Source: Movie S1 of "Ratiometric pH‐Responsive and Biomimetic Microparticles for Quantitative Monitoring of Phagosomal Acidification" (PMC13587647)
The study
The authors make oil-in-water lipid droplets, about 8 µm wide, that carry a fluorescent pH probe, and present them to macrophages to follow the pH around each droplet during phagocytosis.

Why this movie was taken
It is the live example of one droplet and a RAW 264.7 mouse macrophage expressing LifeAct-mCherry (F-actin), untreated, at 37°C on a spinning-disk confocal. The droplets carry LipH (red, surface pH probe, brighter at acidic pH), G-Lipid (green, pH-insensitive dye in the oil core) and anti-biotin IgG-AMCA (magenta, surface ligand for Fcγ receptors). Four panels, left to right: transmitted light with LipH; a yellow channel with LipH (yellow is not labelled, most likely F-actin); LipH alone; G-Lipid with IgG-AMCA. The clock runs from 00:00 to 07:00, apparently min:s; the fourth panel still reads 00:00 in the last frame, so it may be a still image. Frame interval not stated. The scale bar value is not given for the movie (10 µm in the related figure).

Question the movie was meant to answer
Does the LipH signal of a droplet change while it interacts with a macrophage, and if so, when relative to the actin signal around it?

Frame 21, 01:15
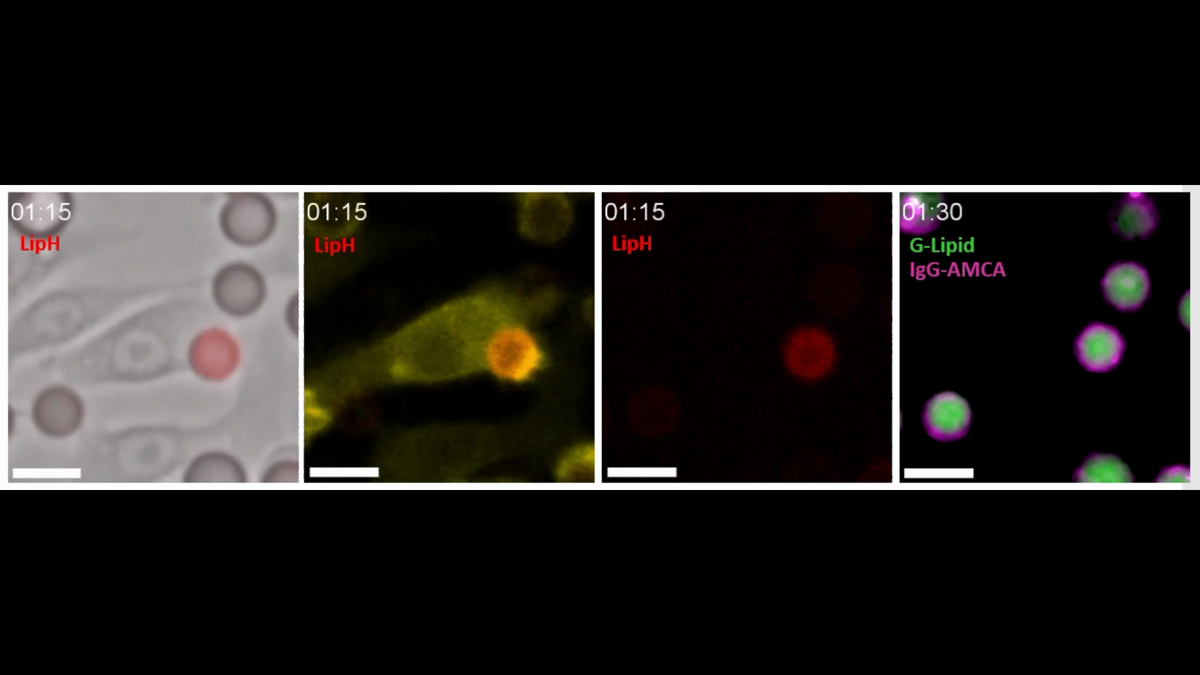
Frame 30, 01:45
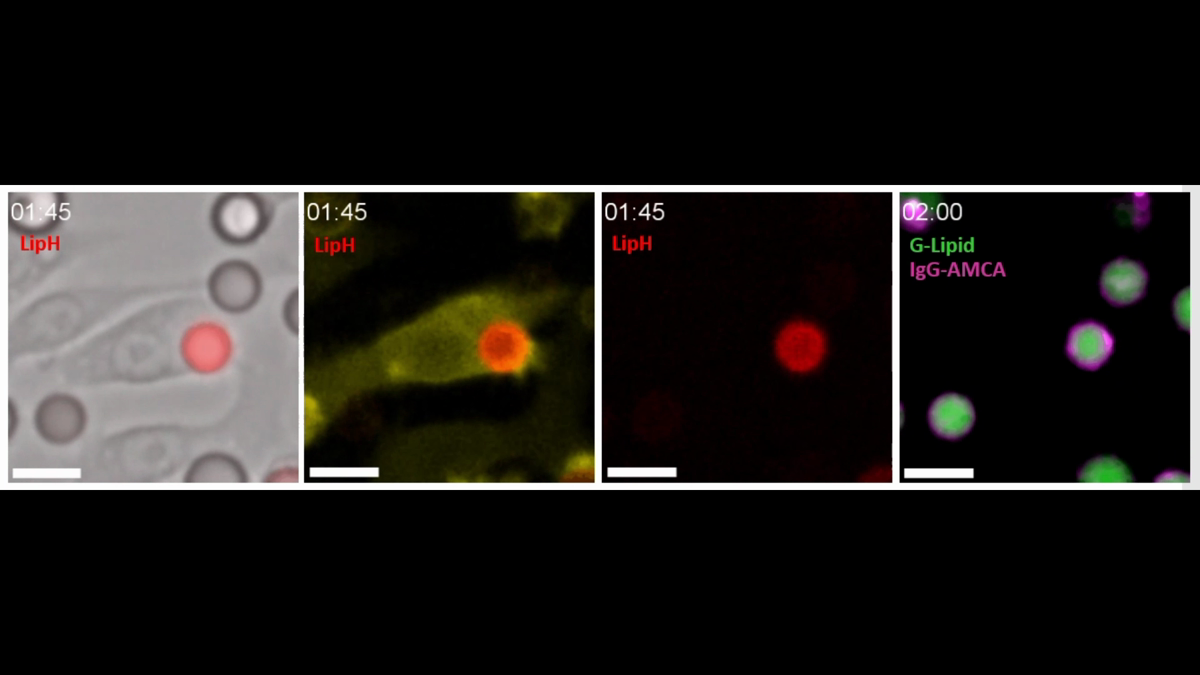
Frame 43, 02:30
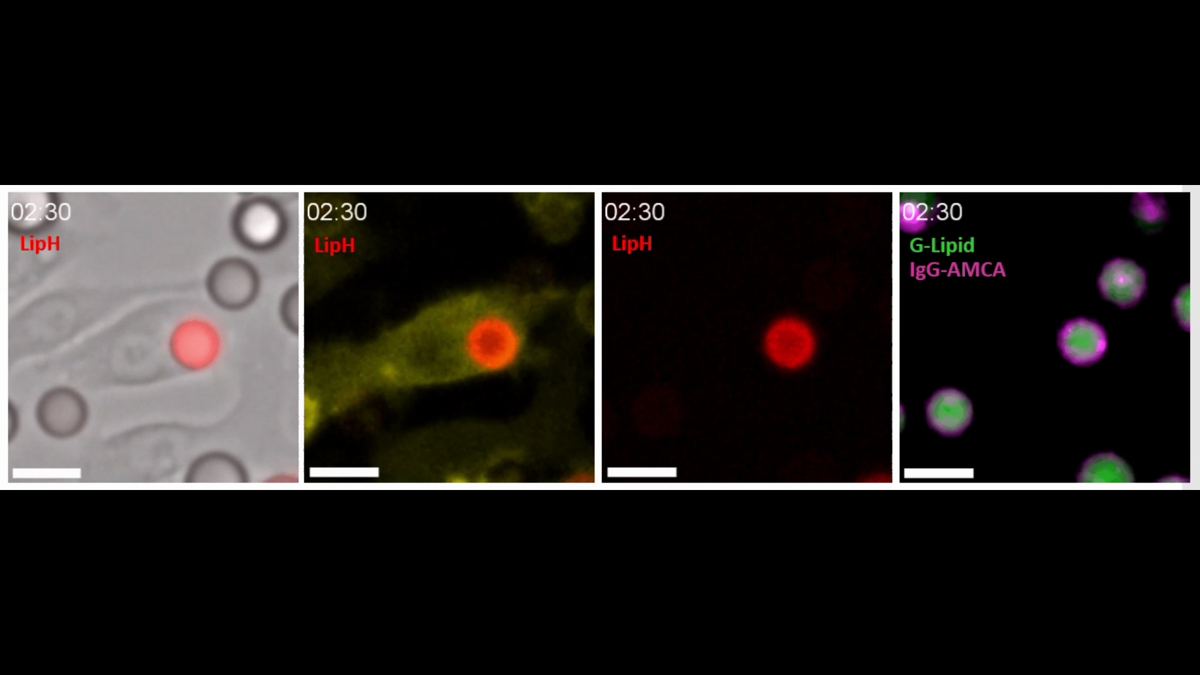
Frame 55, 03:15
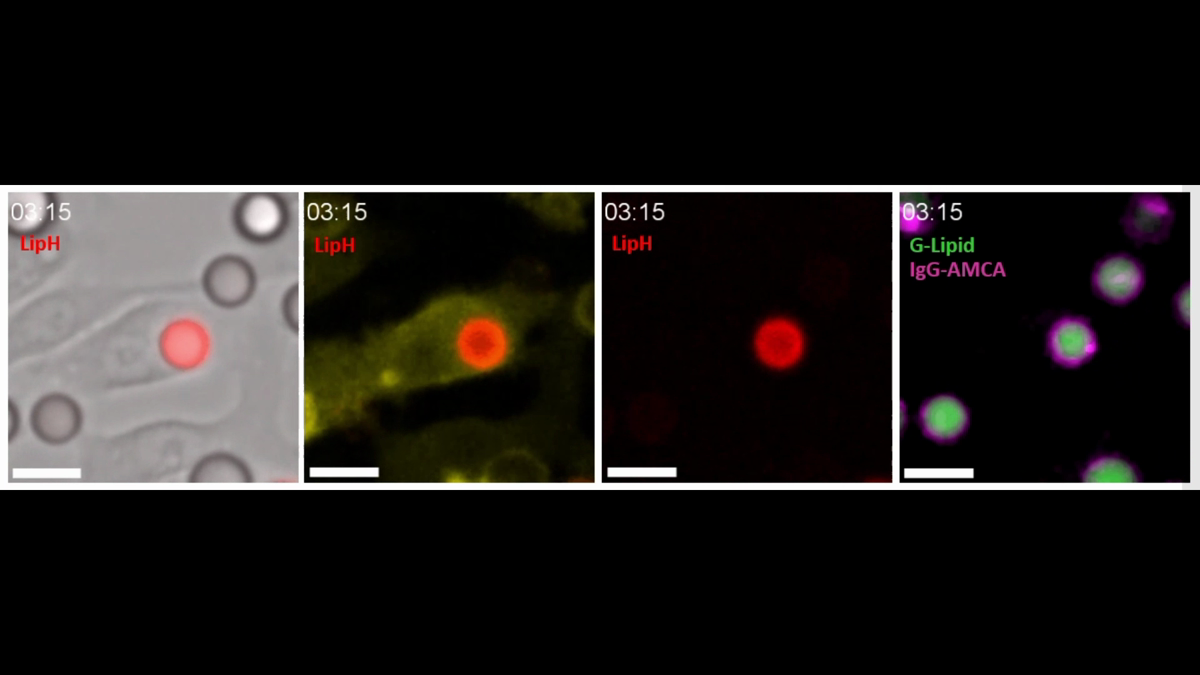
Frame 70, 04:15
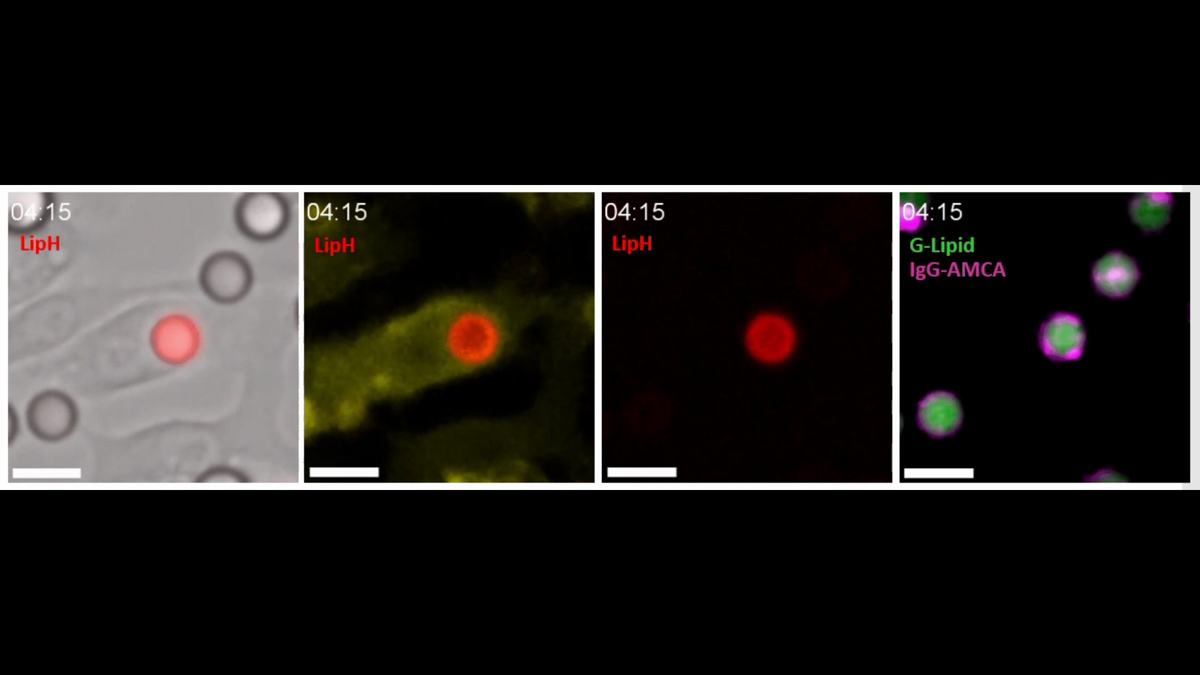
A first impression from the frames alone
An uningested droplet concentrates its IgG into one growing cap without acidifying. Seen: this droplet begins with an even IgG rim. A pale area appears over its middle by 01:15, a bright spot by 02:15, and by 04:15–07:00 a large dense patch that ends off-centre, while the rim thins. LipH stays dim and no clear actin ring forms. The lower-left free droplet loses IgG more evenly, so bleaching alone does not explain it. Other droplets (the far one of the stack, and one at the field edge late on) also look one-sided in IgG. Inference: a thin cell process above or below this plane may touch the droplet, so that Fcγ receptors gather mobile IgG into a synapse-like cap without engulfment; a faint actin-labelled extension of the macrophage lies toward this droplet after about 01:15. Spontaneous clustering, or a plane moving toward the droplet's pole, are alternatives.

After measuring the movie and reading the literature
Antibody gathers into one patch, droplet stays uneaten
On one oil droplet that a nearby macrophage does not swallow within seven minutes, the antibody coat gathers from an almost even layer into one bright patch while the droplet's acid sensor stays dim; a partial cell contact pulling on the mobile antibody is the likeliest cause, but the movie cannot test it and the actin signal does not follow the patch.

What could not be tested comes first. There is no cell-free control, receptor block, z-stack or membrane marker, and the paper's other two movies carry no antibody channel. No figure of the paper could be opened. The one available test of the proposed cause, actin against patch, did not support it.

The macrophage swallows one antibody-coated oil droplet. A neighbour is not swallowed, yet its coat changes. It starts nearly even; from about 01:30 a pale area appears over its middle, then a bright spot, then one dense patch. The ratio of brightest part to rim goes from 1.2-1.3 in the first minute to 2.6 at 02:30 and 3.5 at 05:30. The other uningested droplet that stays whole in the field reaches only 1.9 in that time. So the patch is seen on 1 of 2 such droplets. A third, the top one, becomes one-sided and has an actin ring, but is cut by the frame and had a bright spot from the start. The engulfed droplet shows several spots. The pH probe on the capped droplet does not rise.

Focus changes strongly in the movie, but alike for both whole droplets, and the green cores keep their size. An even shell would not give a patch brighter than the starting rim. Contrast changes inflate the latest ratios, which I do not rely on.

A contact is plausible: the macrophage's extension reaches the droplet's lower side just before the patch, and the paper says antibody clusters form at such contacts. But actin over the droplet's lower half then falls from 43 to below 20 while the patch grows, a faint actin spot lies 1.2-1.5 um away, and the uncapped droplet overlaps more actin. I therefore put receptor gathering at about one half. Clustering without a cell is the main rival, at about 0.3.

The nearest opened paper, PMC4789268, shows mobile antibody on flat bilayers gathered by macrophage receptors into one patch without engulfment. What remains is one free droplet with a pH readout, cause unproven. The redistribution is real and clear; its mechanism is untested, and the behaviour is of a known kind. Z-stacks with a membrane marker and droplets without cells would decide it.

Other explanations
1. Spontaneous or antibody-crosslinked clustering without a cell: about 0.3. For: no coincident actin; lower-left droplet shows several weak spots. Against: no dominant patch there; n = 1 against 1, and no cell-free time course.
2. A contact patch at a pole that existed early and was partly revealed by the focus shift: about 0.12. For: large shared focus change. Against: peak keeps growing for minutes. Not excluded, as there are no z-data.
3. Even shell cut nearer its pole: about 0.03. Against: the lower-left droplet has the same focus change and no patch; constant G-Lipid radius; patch brighter than the starting rim and off-centre. The methods average 3-um z-stacks for quantification; whether the movie is a projection is not stated.
4. Display scaling, bleaching or lensing alone: about 0.05. Contrast differs between frames and clips blacks (frames 97, 105, 115), which inflates the late ratios, so only values up to frame 88 (3.5 against 1.9) are relied on. It should act on every droplet.

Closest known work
Nearest opened: PMC4789268 (passages). Mobile biotin-lipid-bound IgG under bone-marrow macrophages forms Fc receptor-IgG microclusters that move into one central patch in frustrated phagocytosis. Same: mobile ligand, one patch, no engulfment. Differs: flat bilayer, proven receptor link. Left as new: one free 8-um droplet, with a pH probe showing no acidification, receptor link unproven.
PMC13587647 (source, opened): states the contact-zone clustering on these droplets as earlier knowledge; no such time course in its text.
PMC13720194 (passages): RAW 264.7 cells cluster anti-biotin IgG on bilayers, about 6-fold enrichment; no droplets or pH.
PMC12716991 (abstract only): soft opsonized targets may be nibbled rather than engulfed; not IgG capping.
The authors' earlier droplet paper (their ref. 17) was searched for and not found; it may already show this.

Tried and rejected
Even-shell focus artefact: rejected with transmitted light and G-Lipid radius. Bleaching or scaling alone: rejected against the lower-left droplet. Threshold segmentation replaced by fixed radius, since the outline shrank as the rim dimmed (then 30). Patch-actin match: tested three ways, label-based offsets, image registration, and actin over time; none supports a match. My earlier claim that the top droplet repeats the cap was narrowed: it is cut by the frame and had a bright spot at the start. Rise of LipH: looked for, absent, while the engulfed droplet in the same frames is strongly red.

